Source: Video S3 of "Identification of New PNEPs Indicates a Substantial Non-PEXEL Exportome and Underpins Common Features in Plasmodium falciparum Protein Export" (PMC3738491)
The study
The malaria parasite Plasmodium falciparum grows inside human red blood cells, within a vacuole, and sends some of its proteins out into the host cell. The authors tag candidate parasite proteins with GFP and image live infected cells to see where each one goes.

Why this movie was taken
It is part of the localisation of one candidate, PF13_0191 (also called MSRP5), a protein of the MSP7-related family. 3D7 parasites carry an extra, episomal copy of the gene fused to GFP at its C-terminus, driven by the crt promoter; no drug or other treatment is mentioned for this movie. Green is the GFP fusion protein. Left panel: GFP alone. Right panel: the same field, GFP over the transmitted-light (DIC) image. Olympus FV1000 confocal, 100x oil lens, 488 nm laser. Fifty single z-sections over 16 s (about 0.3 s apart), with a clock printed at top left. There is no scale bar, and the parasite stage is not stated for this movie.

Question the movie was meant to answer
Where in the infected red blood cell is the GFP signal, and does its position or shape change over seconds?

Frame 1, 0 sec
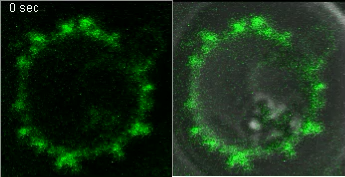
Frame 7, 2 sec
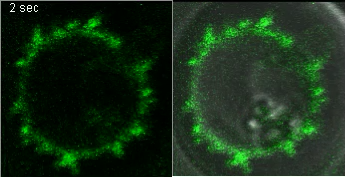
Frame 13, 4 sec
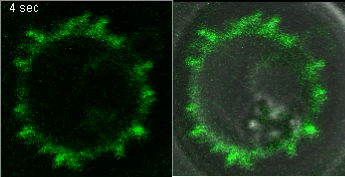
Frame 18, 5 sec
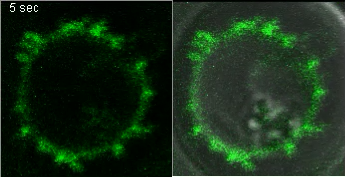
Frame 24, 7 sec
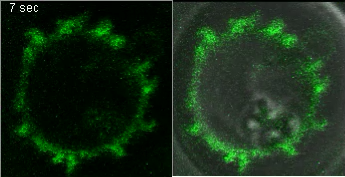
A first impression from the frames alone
The parasite's boundary carries many short, mobile MSRP5-GFP projections that reshape in fractions of a second while staying rooted. Seen: most MSRP5-GFP foci around the ring change shape between frames about 0.3 s apart. Spikes lean, forks open, knobs extend, and neighbours blur together and separate. The ring itself holds its place, the host cytosol stays mostly dark, and no focus visibly departs. Known: a soluble vacuole protein would be expected to outline the parasite, and vacuole tubules are described in Plasmodium. Inference: the vacuole edge is probably a field of flexible tubules or blebs filled with MSRP5-GFP. This fits neither a smooth sac nor a set of exported vesicles. One optical plane leaves the share of apparent change caused by tilting unknown.

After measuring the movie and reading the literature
Flexible GFP spikes fringe a malaria parasite
In one infected red blood cell, a GFP-tagged malaria protein marks short spikes around the parasite that bend, extend and, in some cases, slide sideways within seconds while the parasite itself stays put; the authors already reported these as mobile protrusions, and their membrane staining argues against simple vacuole tubules.

The movement is real, in the one MSRP5-GFP cell filmed. Around a nearly still parasite, the protein forms a rim with about 13 foci per section, many of them short spikes. They lean, lengthen, merge and separate within seconds. Drift and bleaching are small. A simulated still ring with the measured noise keeps its pattern indefinitely (0.85-0.99); the real fine pattern is essentially lost over 45 frames at the rim, just outside it, and at the tips.

That last result goes against part of the observation, and against my first analysis. An uncorrected test had suggested a stable rim beneath moving tips; once broad brightness differences were removed, the rim's fine pattern proved to change too. 'Rooted' is therefore right only in the sense that the spikes appear to stay at the boundary. Of nine tracked foci, seven passed a backward-tracking check: four moved over 12-17 pixels along the rim and three over less than 5, against 0.5-2.3 in the still simulation. Two failed and are discarded. One spike reaches about 27 pixels, swings, then disappears after frame 44; retraction and tilting out of the plane cannot be separated. Detached-looking pieces appear in 10 of 50 frames, nine at one site, too briefly to call release.

What the spikes are is untested by this movie. The idea of vacuole tubules filled with protein remains possible, but the authors' membrane dye did not follow the spikes in either of the two cells shown, and they place the protein outside the vacuole membrane. Immuno-EM shows gold at host-cell structures in one cell, not at a joined spike. Neither is decisive: the dye labels known P. berghei vacuole tubules weakly, and the blot has several bands. Endogenous MSRP5 was not detected, and the authors raise overexpression. Whether motion is thermal or active is unknown.

The other two movies show one cell with a different protein, as moving dots without spikes. Stills show spiky or beaded rims in four more MSRP5-GFP cells, without motion.

The paper already reports 'mobile protrusions at the parasite periphery' and cites this movie; similar moving protrusions were later described elsewhere. What is left is a small measurement of unequal sideways mobility in one cell. The useful next test is simultaneous volume imaging of native-level MSRP5-GFP with vacuole lumen and membrane markers, with fixed-cell controls.

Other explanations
(1) Vacuole-lumen tubules or blebs filled with MSRP5-GFP, the first reader's reading (about 40%). For: signal peptide, rim-like signal, motile P. berghei vacuole tubules, mobile worm-like protrusions from the P. falciparum PVM in export-jammed cells. Against: Bodipy-negative in 2 of 2 cells shown. Not excluded.
(2) Separate vesicles tethered at the rim (about 10%). For: detached-looking pieces in 10 of 50 frames; free foci in 20% of cells; discrete PF14_0045 foci. Against: elongated joined spike.
(3) Only noise, drift, bleaching or scan distortion (<2%). Against: flat static simulation, small drift, and arcs of 12-17 px in both directions (90 and 300 deg one way, 328 deg the other).
(4) Static projections crossing the plane through tilt or focus change. Cannot be excluded for individual fading events such as the 335 deg spike after frame 43, nor for the share of apparent shape change; unlikely as the whole cause because foci move in opposite angular directions while DIC stays still.

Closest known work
Nearest: PMC3738491 (opened; source), same protein and same movie, mobile protrusions already named. Left as new: only a measurement in one cell, that some projections shift along the rim (4 of 7 reliable tracks) and others hardly do (3 of 7).
PMC4864081 (opened, relevant passages): small, mobile, worm-like protrusions at the P. falciparum periphery; same look, but with other cargo and only under an export block.
PMC4518229 (opened, relevant passages): motile P. berghei vacuole tubules, undirected folding, not affected by cytoskeletal inhibitors; different species, longer and fewer tubules, lumen identity tested.
PMC4912828 (opened, relevant passages): PfRab5b in a rapidly moving compartment on the host face of the tubovesicular network; ceramide-positive, unlike here.

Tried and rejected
Noise-only flicker: rejected by static simulation. Drift, bleaching, splicing: too small or absent. My own claim that the rim pattern is much more stable than the tips: withdrawn, because it vanished once broad intensity differences were removed. Long-lag displacements of the 131 and 252 deg foci: withdrawn after failing the backward-tracking check (14 and 1 of 50 frames agree). Vesicle release: not accepted; detached-looking pieces are brief and 9 of 10 are at one site. High-threshold connection test (60): scored the long spike as detached in many frames, against the eye and against the lower threshold (35), where it was detached only in frame 49; judged a threshold effect, but it means continuity is not proven in every frame. First polar analysis failed at the left edge and was redone. PF14_0045 foci also move (MSD from lag 1 to 128 frames: 2.2 to 9.0, 2.9 to 12.6 and 4.1 to 76.7 px^2), so peripheral movement is not special to MSRP5.

